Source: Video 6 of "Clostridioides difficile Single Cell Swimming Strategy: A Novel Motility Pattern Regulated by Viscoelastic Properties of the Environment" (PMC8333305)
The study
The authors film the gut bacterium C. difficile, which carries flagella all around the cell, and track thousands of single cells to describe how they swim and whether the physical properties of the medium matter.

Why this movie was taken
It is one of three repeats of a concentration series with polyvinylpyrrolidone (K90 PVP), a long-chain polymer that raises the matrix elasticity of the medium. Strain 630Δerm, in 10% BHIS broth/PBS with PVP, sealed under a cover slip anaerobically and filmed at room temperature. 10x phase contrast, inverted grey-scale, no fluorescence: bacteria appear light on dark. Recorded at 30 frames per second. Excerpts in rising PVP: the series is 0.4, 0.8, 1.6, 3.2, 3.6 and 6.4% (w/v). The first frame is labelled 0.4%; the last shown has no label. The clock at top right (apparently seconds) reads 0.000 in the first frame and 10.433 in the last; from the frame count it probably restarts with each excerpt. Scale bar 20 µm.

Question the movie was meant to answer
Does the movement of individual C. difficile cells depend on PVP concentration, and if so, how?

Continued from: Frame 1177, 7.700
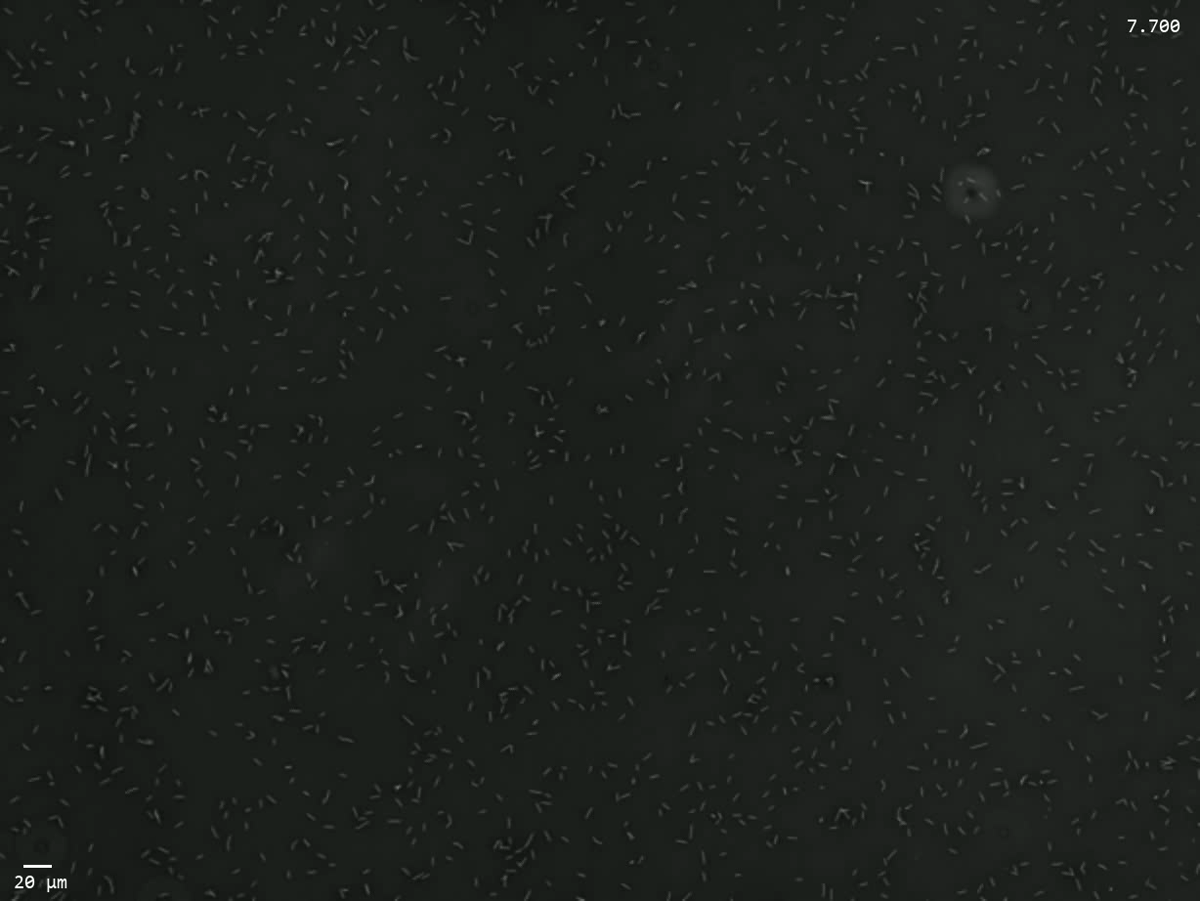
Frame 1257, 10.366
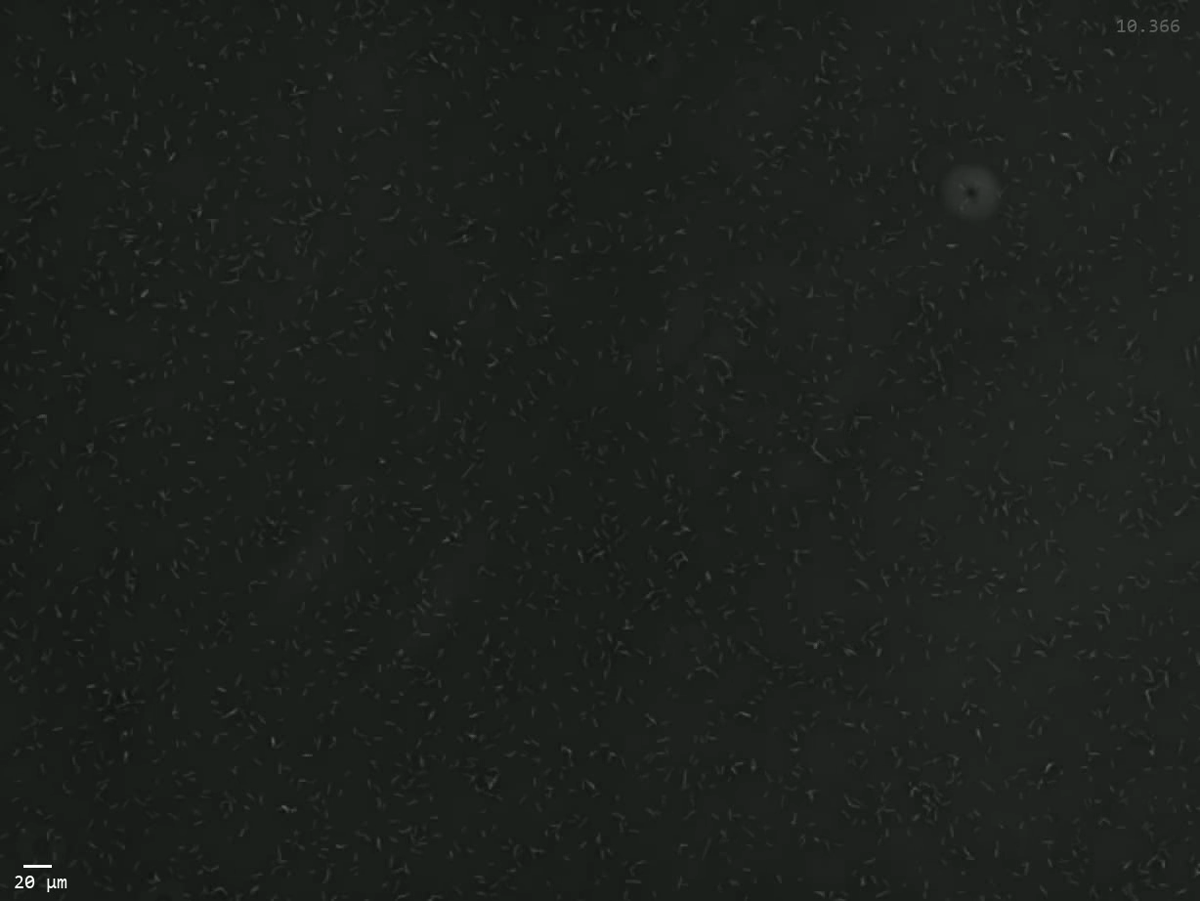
At 3.2% PVP, C. difficile keeps the same division of labour to the end of the excerpt: swimmers stream past cells that stay fixed. Between 7.700 and 9.8 s just under half of the cells I can follow move less than 1 µm, while the fastest tenth travel 28 µm or more. That is why several crowded patches stay where they were although neighbours within them keep changing: fixed rods hold the pattern and passing rods redraw it.

The swimmers bend gradually and only rarely turn back; I find at most about one reversal per cell in half a minute, against one a second in the 1.6% sample. Lasting patches are therefore not cells shuttling back and forth. The fixed rods show hardly any wobble, so attachment to the glass is likelier than idle flagella, although either could add to it. Why so many are fixed here cannot be read from this sample: surface contact, handling or a change in the cells themselves could each do it.

The fainter, denser rods at 10.366, with the clock fading, are probably the next sample dissolving in.

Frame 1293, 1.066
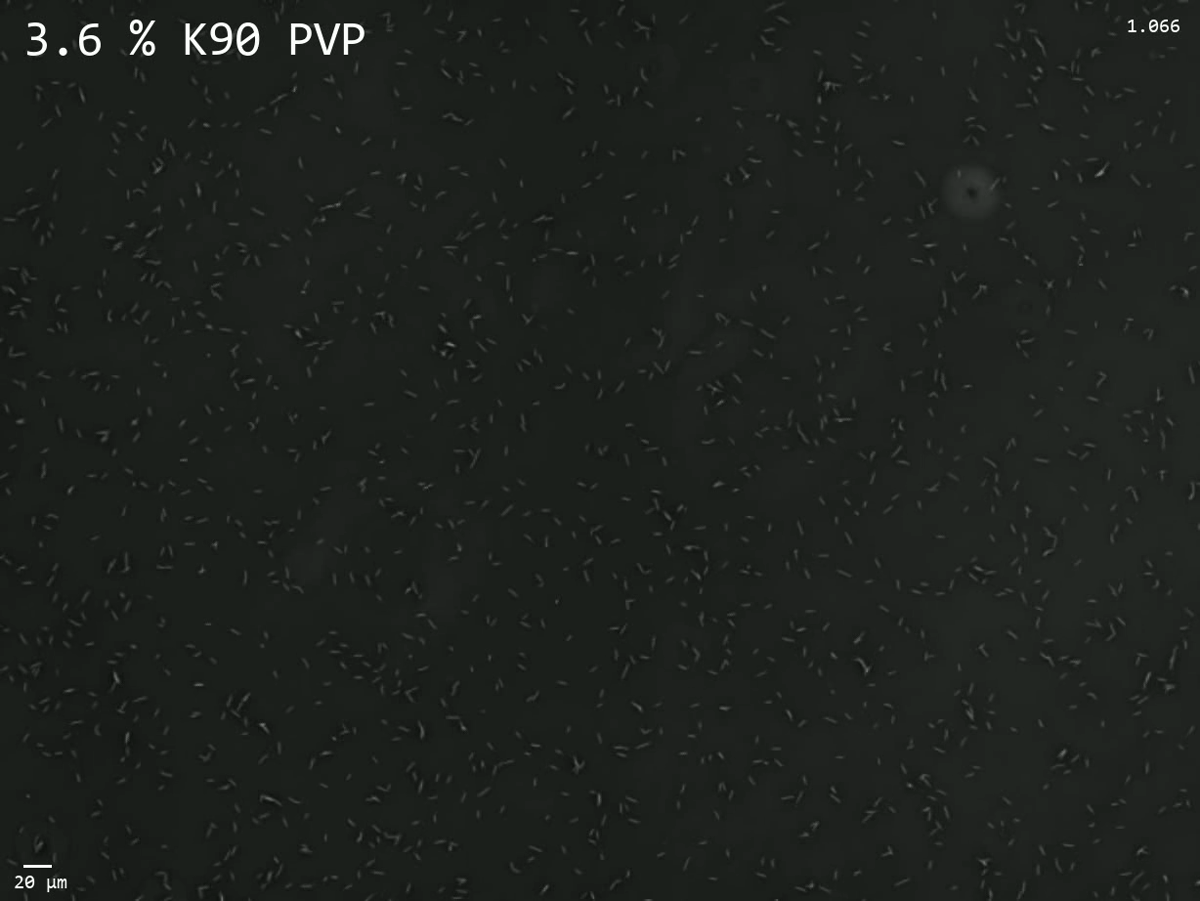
At 3.6% PVP, *C. difficile* swims almost as one population: within the first second nearly every cell is running smoothly in its own direction. The restarted clock and new population confirm the faint crowd was a dissolve. Views 0.13 s apart let most rods be followed. From about 0.27 to 1.066 s the typical cell advances 10 µm, two body lengths, at about 12 µm/s, and more than nine in ten exceed 4 µm/s. The movement is along the body axis, and headings point all ways, so flow is not carrying them.

In a fluid several times more viscous than water, diffusion should move a cell only a few tenths of a micrometre per view, so the flagella must be supplying the thrust. Only about one cell in thirty stays within a micrometre, far fewer than at 3.2%; the small step in polymer is unlikely to release so many cells, so the fixed ones there probably reflect that preparation. Groups look similar over such a short time because two body lengths is close to the spacing between neighbours, not because cells linger.

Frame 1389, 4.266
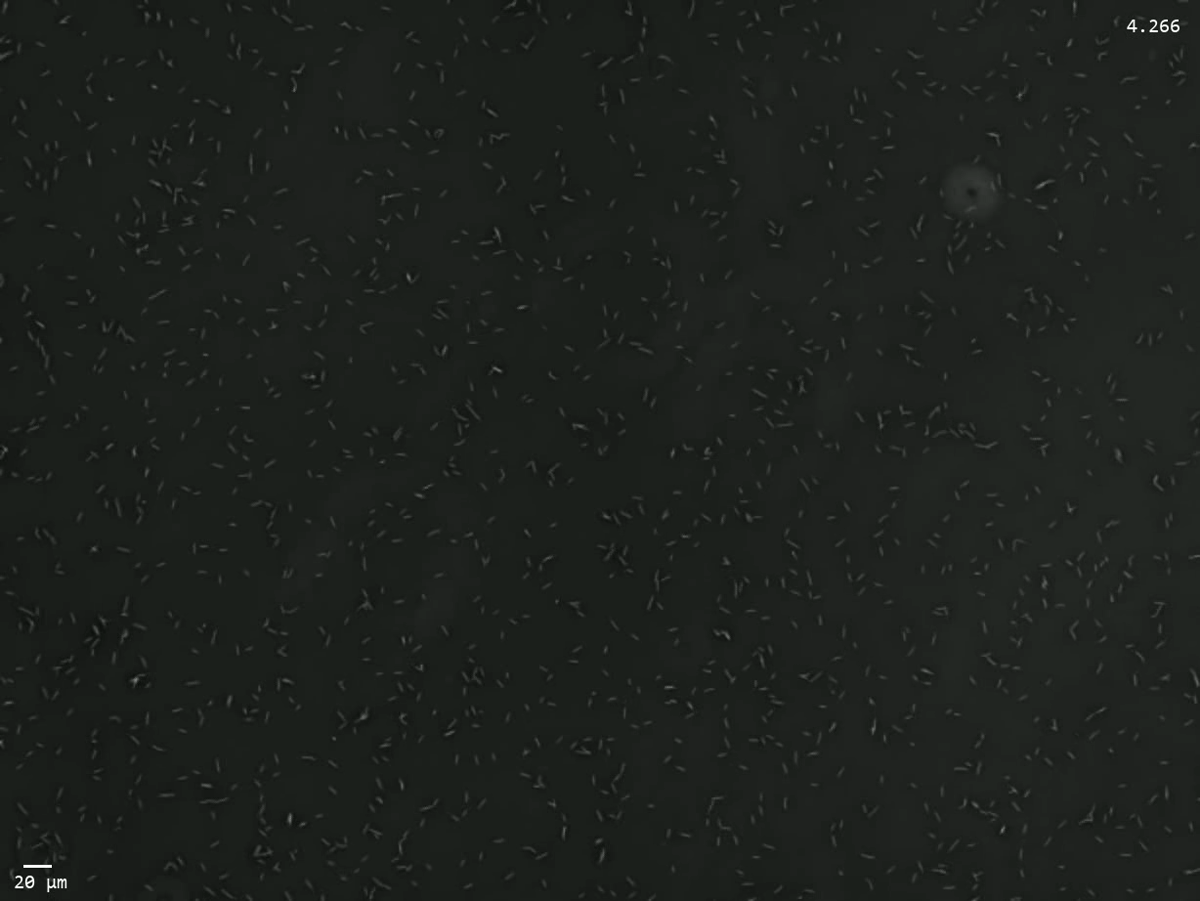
At 3.6% PVP, *C. difficile* keeps running one way for seconds at a time, so groups of rods dissolve simply because their members swim apart. Over the 3.2 s to 4.266 s, the cells I can follow end a median of 36 µm, about seven body lengths, from where they were, close to what an unbroken run at 12 µm/s would give. The paths curve gently in all directions without common drift, and the optical mark stays fixed.

One conspicuous long form, probably a dividing cell or unseparated pair, is typical in this. It moves toward the optical mark by about 40 µm in 3.2 s, or 12–13 µm/s, with each step in the same general direction. Diffusion could not produce that, so its flagella are giving sustained thrust despite the higher drag, and carrying a longer body costs it no obvious speed. Clear turn-backs are rare across the field, in contrast to the steady reversing at 1.6%. Motors that switch less often, or a bundle that holds together longer, would both lengthen runs in this way.

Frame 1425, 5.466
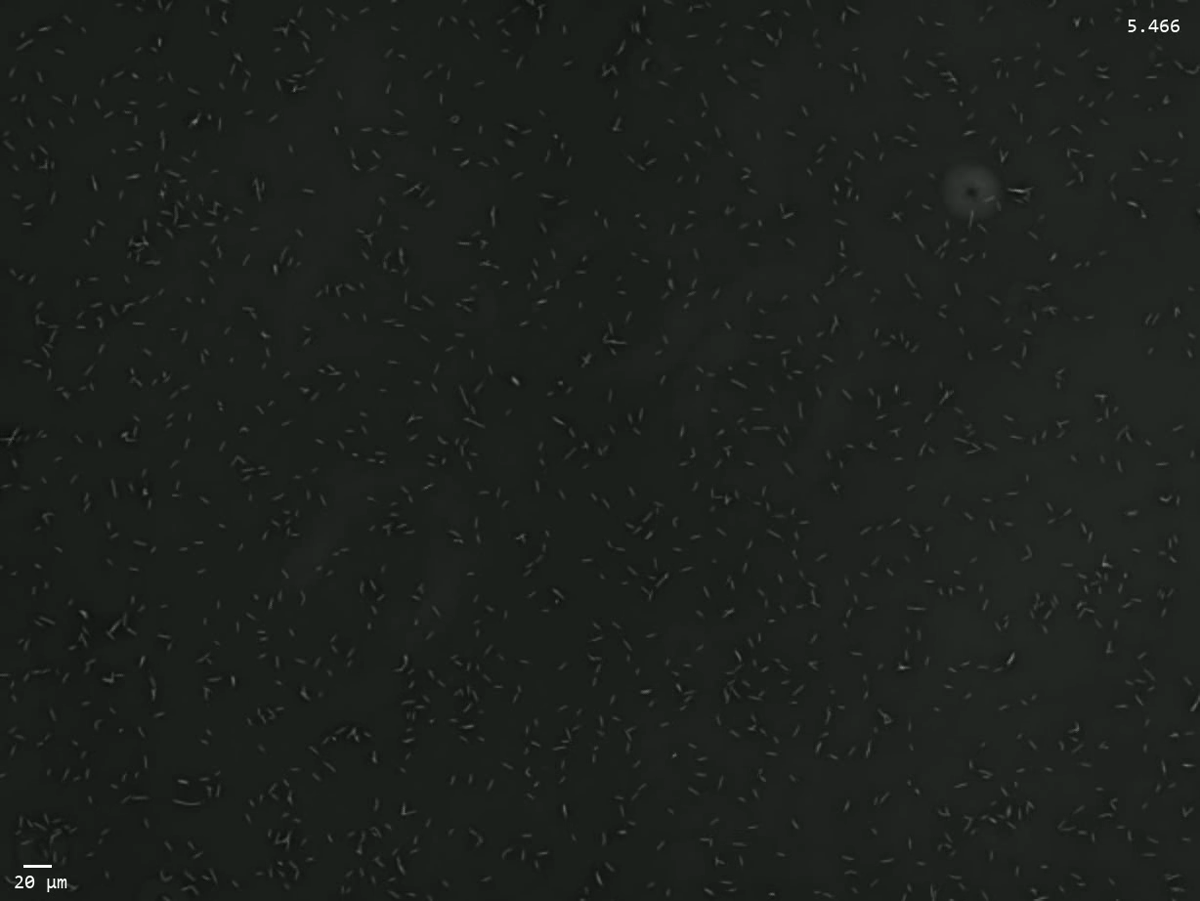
At 3.6% PVP, *C. difficile* keeps swimming, and the long form followed earlier is still under way. It advances about 17 µm farther toward the optical mark in 1.2 s, roughly 14 µm/s. With views 0.13–0.27 s apart I see no backward step, so its one-way progress has now lasted over 4 s. Its motors are probably keeping a net thrust in one direction, although reversals shorter than these gaps could still escape.

The single rods around it behave the same way. They move about a third of a body length between the closest views and a median of 14 µm over the whole 1.2 s, also about 12 µm/s, with nine in ten clearly under way and no common drift. One crowded patch appears to stay in place while its members rearrange; with nearly all cells running, this is probably a mixture of departures and arrivals around the few fixed rods, not cells shuttling inside it. That short single rods and a long form swim equally fast suggests that thrust grows with body length roughly as drag does, as expected if flagella are spread all along the cell.

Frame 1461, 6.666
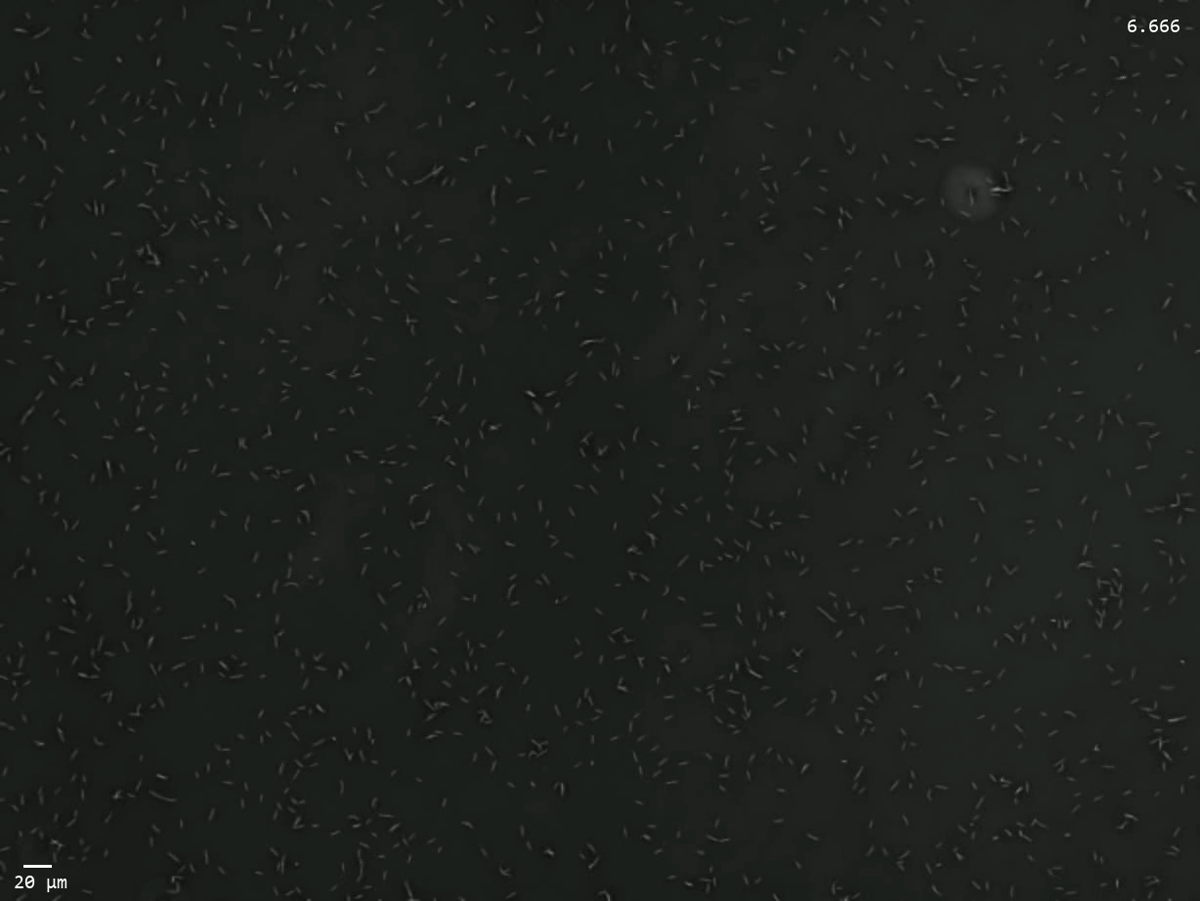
At 3.6% PVP, *C. difficile* continues to swim, and one-way travel is the rule rather than a feature of a few conspicuous cells. The long form by the optical mark advances another 12–14 µm in 1.2 s, roughly 11 µm/s, and reaches the mark's edge without a visible backward step. A second long, curved form, probably a dividing cell or short chain, moves about 17 µm, mostly along its own length, as its bend opens, with a shorter rod nearly keeping pace. A conspicuous rod elsewhere covers a similar distance in a largely opposite direction, so flow cannot explain all three.

Travel along the body axis fits flagella gathered behind the cell, though I cannot see the filaments. Ordinary rods match these forms: the median cell moves about 14 µm in the same 1.2 s, and its steps along the body are more than ten times those across it, so swimming is straight with little wobble. Only a few cells in a hundred stay within a micrometre.

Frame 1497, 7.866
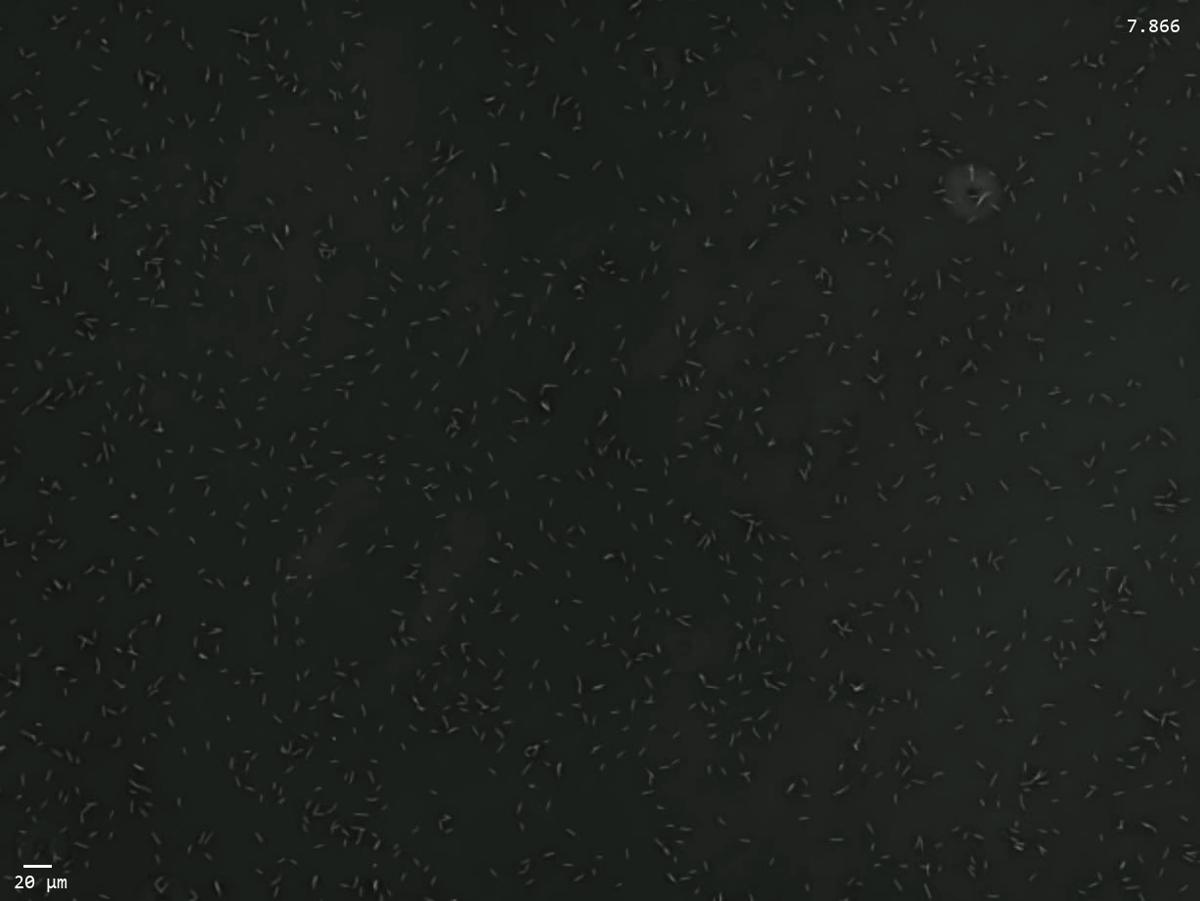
At 3.6% PVP, *C. difficile* goes on swimming, and the long form shows how a run is steered. As it crosses the optical mark it keeps up roughly 10–14 µm/s while its body swings by tens of degrees, so it follows a curve without stopping or backing up. Diffusion should turn a cell this long by only a few degrees in such a viscous fluid, so the turn is probably active or imposed by contact: an uneven bundle, the pull of the nearby glass or a brush with neighbouring rods could each bend the path. No separate turning event like the tumble of *E. coli* is needed.

Around it the ordinary rods behave alike. The median cell covers about 14 µm in these 1.2 s, nine in ten are clearly under way, and many paths bend gently. Local crowding is mostly brief, as running cells come together and part. A few in a hundred stay within a micrometre, including one rod beside the mark that keeps its place while others pass. These cells are probably attached, since neighbours in the same fluid swim freely.

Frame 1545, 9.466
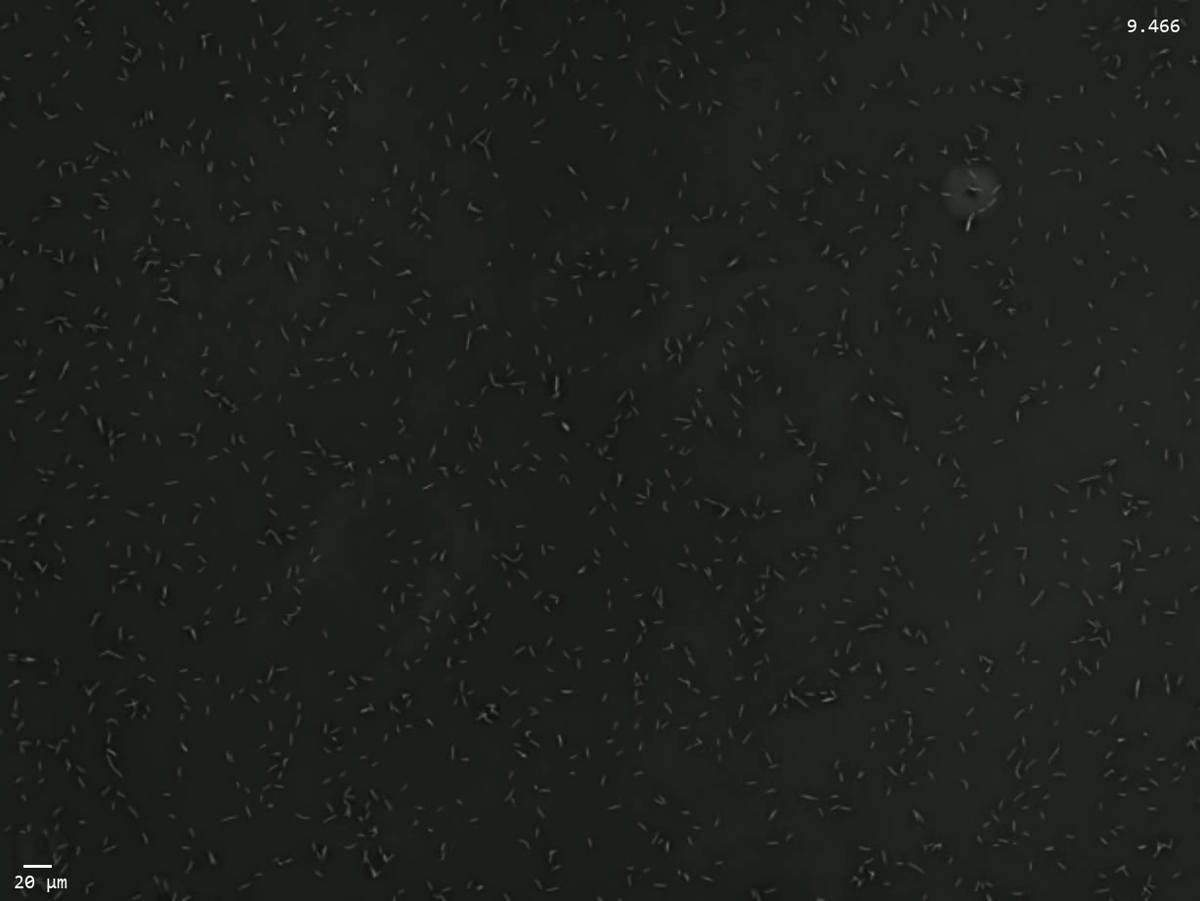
At 3.6% PVP, *C. difficile* keeps swimming, with steady travellers passing right beside the few cells that stay fixed. The long form completes its curve and leaves the optical mark along its new heading, covering roughly 20 µm in 1.6 s, about 12 µm/s. It can be followed through the mark without a break, so its change of direction was a continuous turn and not a halt followed by a fresh run. Near the field centre, another elongated cell slides about as far along its length, while a bright rod beside it advances about 12 µm in the last second in even steps without backing up.

The population keeps the same pace, with a median of 19 µm in 1.6 s. Crowding is mostly transient: clusters form and open as swimmers cross. Beside the mark a fixed rod shows this well, as a second cell swims up to it, lies across it for about half a second and then moves off on the other side. Contact therefore need not capture a swimming cell. I see no general drift, and clear turn-backs remain rare.

